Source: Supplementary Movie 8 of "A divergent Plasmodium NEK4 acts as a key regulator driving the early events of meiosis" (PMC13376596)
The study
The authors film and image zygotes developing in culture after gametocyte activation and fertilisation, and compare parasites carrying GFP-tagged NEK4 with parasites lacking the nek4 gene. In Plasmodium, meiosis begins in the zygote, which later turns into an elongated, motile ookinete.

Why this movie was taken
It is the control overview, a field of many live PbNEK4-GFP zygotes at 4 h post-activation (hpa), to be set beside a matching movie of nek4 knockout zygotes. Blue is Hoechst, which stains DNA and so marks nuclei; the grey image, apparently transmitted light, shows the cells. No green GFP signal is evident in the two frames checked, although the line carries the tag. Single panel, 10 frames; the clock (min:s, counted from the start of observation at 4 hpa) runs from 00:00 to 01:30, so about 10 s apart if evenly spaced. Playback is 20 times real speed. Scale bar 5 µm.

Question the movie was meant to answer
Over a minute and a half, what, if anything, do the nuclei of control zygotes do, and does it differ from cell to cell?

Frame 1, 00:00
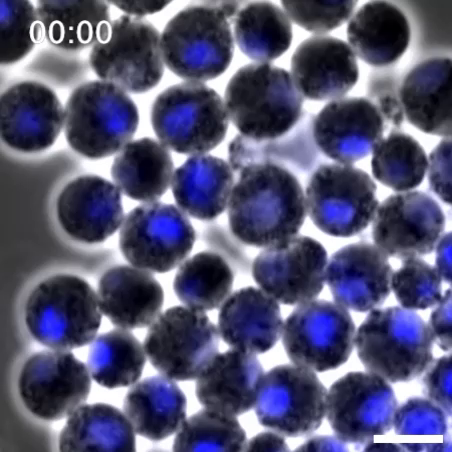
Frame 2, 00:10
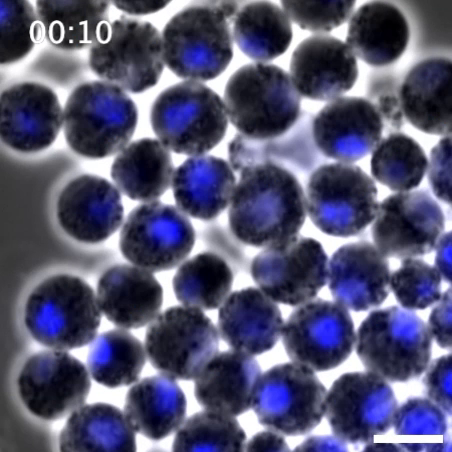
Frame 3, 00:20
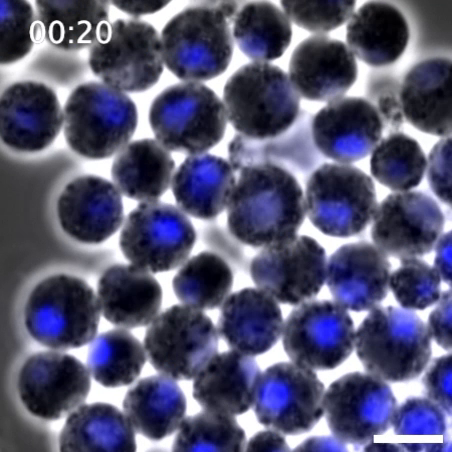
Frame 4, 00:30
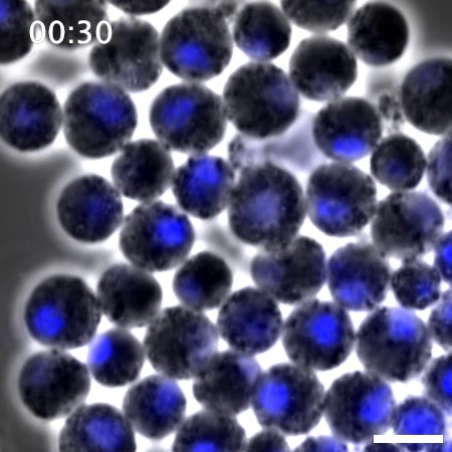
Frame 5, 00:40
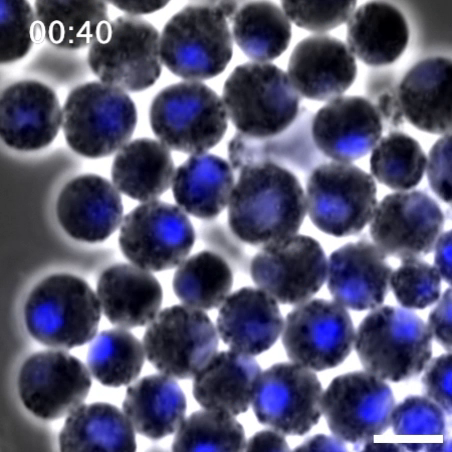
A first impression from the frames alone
Zygote nuclei keep moving and deforming inside nearly fixed, round cells at 4 hpa. Seen: DNA masses shift by up to about 0.7 µm in 10 s, change between wedge, oval and round forms, and move in different directions in neighbouring cells while outlines barely move. Established: in other eukaryotes, cytoskeletal forces on the nuclear envelope move meiotic prophase chromosomes and sometimes the whole nucleus. Inference: these zygotes may have a comparable meiotic nuclear motion, perhaps driven by microtubules and dynein, despite Plasmodium's unusual nuclear organisation. The motion occurs before any ookinete protrusion, so it is not explained by elongation. Rolling of cell contents remains an alternative.

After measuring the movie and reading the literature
Malaria zygote nuclei shift inside still, round cells
In living malaria-parasite zygotes four hours after activation, DNA shifts by up to about 0.7 µm in 10 s while the round cell outline stays put (10 of 18 tracked nuclei ranged over more than 0.6 µm in 90 s), but this is what the source paper already reports, plots and interprets.

Plasmodium zygotes enter meiosis while still round. The first reader saw nuclei sliding and changing outline inside nearly fixed cells. That is correct: in 18 tracked zygotes, outlines drifted 0.02 µm per 10 s while DNA moved a median 0.16 µm, at most 0.67 µm, and 10 of 18 nuclei ranged over more than 0.6 µm in 90 s. Drift, bleaching and repeated frames do not explain it. Cells differ: one nucleus ranges 1.73 µm, another 0.34 µm. Shape change is seen only in projection, so true deformation is untested.

The cause was not tested in this movie. No microtubule removal, dynein loss or 3D surface mark exists in these data, and the authors deferred the dynein experiment. The one test I could run on NEK4 dependence came out against a clear difference: 6 of 12 knockout nuclei in Movie 10 also exceeded 0.6 µm, with medians of 0.61 against 0.62 µm, p = 0.66. With one field per genotype this does not overturn the paper's replicated scoring, but the movie pair measured this way does not show the contrast alone.

The finding is already the paper's. Movie 8 is captioned as moving nuclei, the text invokes horsetail movement, Fig. 2 traces the movement behind an EB1-marked organising centre and plots its timing, Fig. 3b plots its loss in knockouts, and Fig. 6 proposes dynein with question marks. Supplementary Fig. 5 places DHC3 beside the nucleus. Microtubule force is supported by association; dynein is inferred. In fission yeast the motor is established.

Rolling is not excluded in every cell. The paper calls the peripheral focus largely stationary. In Movie 2, among six zygotes chosen for a visible patch, I read it as nearly fixed in three and moving in three. In two of the moving three the nucleus turned the same way; in the third the patch swept about a quarter turn while the nucleus stayed put, which is not rigid rolling. These are readings by eye, since automated tracking failed. In Movie 8, granule rotation opposite the nucleus was not tied to nuclear angle (rho 0.09, p = 0.35, 112 steps), a weak negative because granule matching is poor; one small knockout subset was nominally positive.

Verdict: real, seen also in both other tagged-line movies opened, already reported and plotted in the source paper. What is left as new is a set of displacement values and two cautions, neither strong enough to be a finding.

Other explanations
1. Rolling of the cell or its contents: about 30% as a material contributor, 10–15% as main cause. For: in Movie 2 the cortical patch moves in 3 of 6 inspected zygotes (read by eye; cells chosen for a visible patch, not at random). In 2 of those 3 ('right', 'bl') patch and nucleus turn the same way; 'bl' rests on two frames. Against: in the third ('top') the patch goes from about 6 to 3 o'clock in 100 s while the nucleus stays near 12, so it is not rigid rolling; in the other 3 ('left', 'bottom', 'rr') the patch is nearly fixed, though 'left' slips slightly. 'rr': patch within about 5°, nucleus over about 16°. In Movie 8, granules opposite the nucleus are not significantly tied to nuclear angle (rho 0.09, p 0.35, 112 steps; rho 0.19, p 0.17, 53 better-matched steps; rho 0.23, p 0.28, 24 steps). This is a weak negative: frame-to-frame match is only about 0.3–0.5, although synthetic 10° turns were recovered in 6 of 6 cells. With the nucleus left in the ring a correlation did appear (0.35 control), and one knockout subset was nominally positive (rho 0.50, p 0.029, 19 steps, uncorrected).
2. Jostling or cytoplasmic flow independent of NEK4: about 25% as a major part. For: 6 of 12 knockout cells exceed 0.6 µm. Against: the paper's replicated scoring. Caveats: one field each, larger-looking knockout cells and more outline drift (0.05 vs 0.02 µm per step).
3. Stage drift or display artefact: rejected; outlines move 0.02 µm per step. Focus change still adds to apparent shape change.
4. Ookinete elongation: rejected in this movie; the cells remain round.

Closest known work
Nearest opened: PMC13376596 (the source) reports the same movement at the same stage with the same interpretation. All that is left here is per-cell displacement numbers and two cautions. PMC12776498 (its preprint, opened): same finding and same rotation argument. PMC4359684 (opened): fission yeast horsetail movement, elongated nucleus moved back and forth for about 2 h by dynein on cytoplasmic microtubules; same idea, different organism, motor established. Not opened, search results only: PMC4831013 (microtubule-led horsetail movement), PMC5767173 (review of nuclear-envelope-linked chromosome dynamics). No earlier Plasmodium zygote report surfaced in four searches, which is a limited search.

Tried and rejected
Automated cortical-patch tracking in Movie 2 failed for moving patches: it locked onto neighbours or noise, and unwrapped rim plots also did not give a clean trace for them. They did show a short bright segment drifting in 'right', a fixed band in 'rr' and a slow late shift in 'bottom'. Moving patches therefore rest on consecutive enlarged frames. The first granule-rotation correlation (0.35 control; 0.43 knockout, all steps) came from a ring that included the nucleus; with it excluded the control result was not significant. Control versus knockout was not significant at any of three thresholds for step, largest step, excursion or path (lowest p 0.094, step at threshold 0.4).

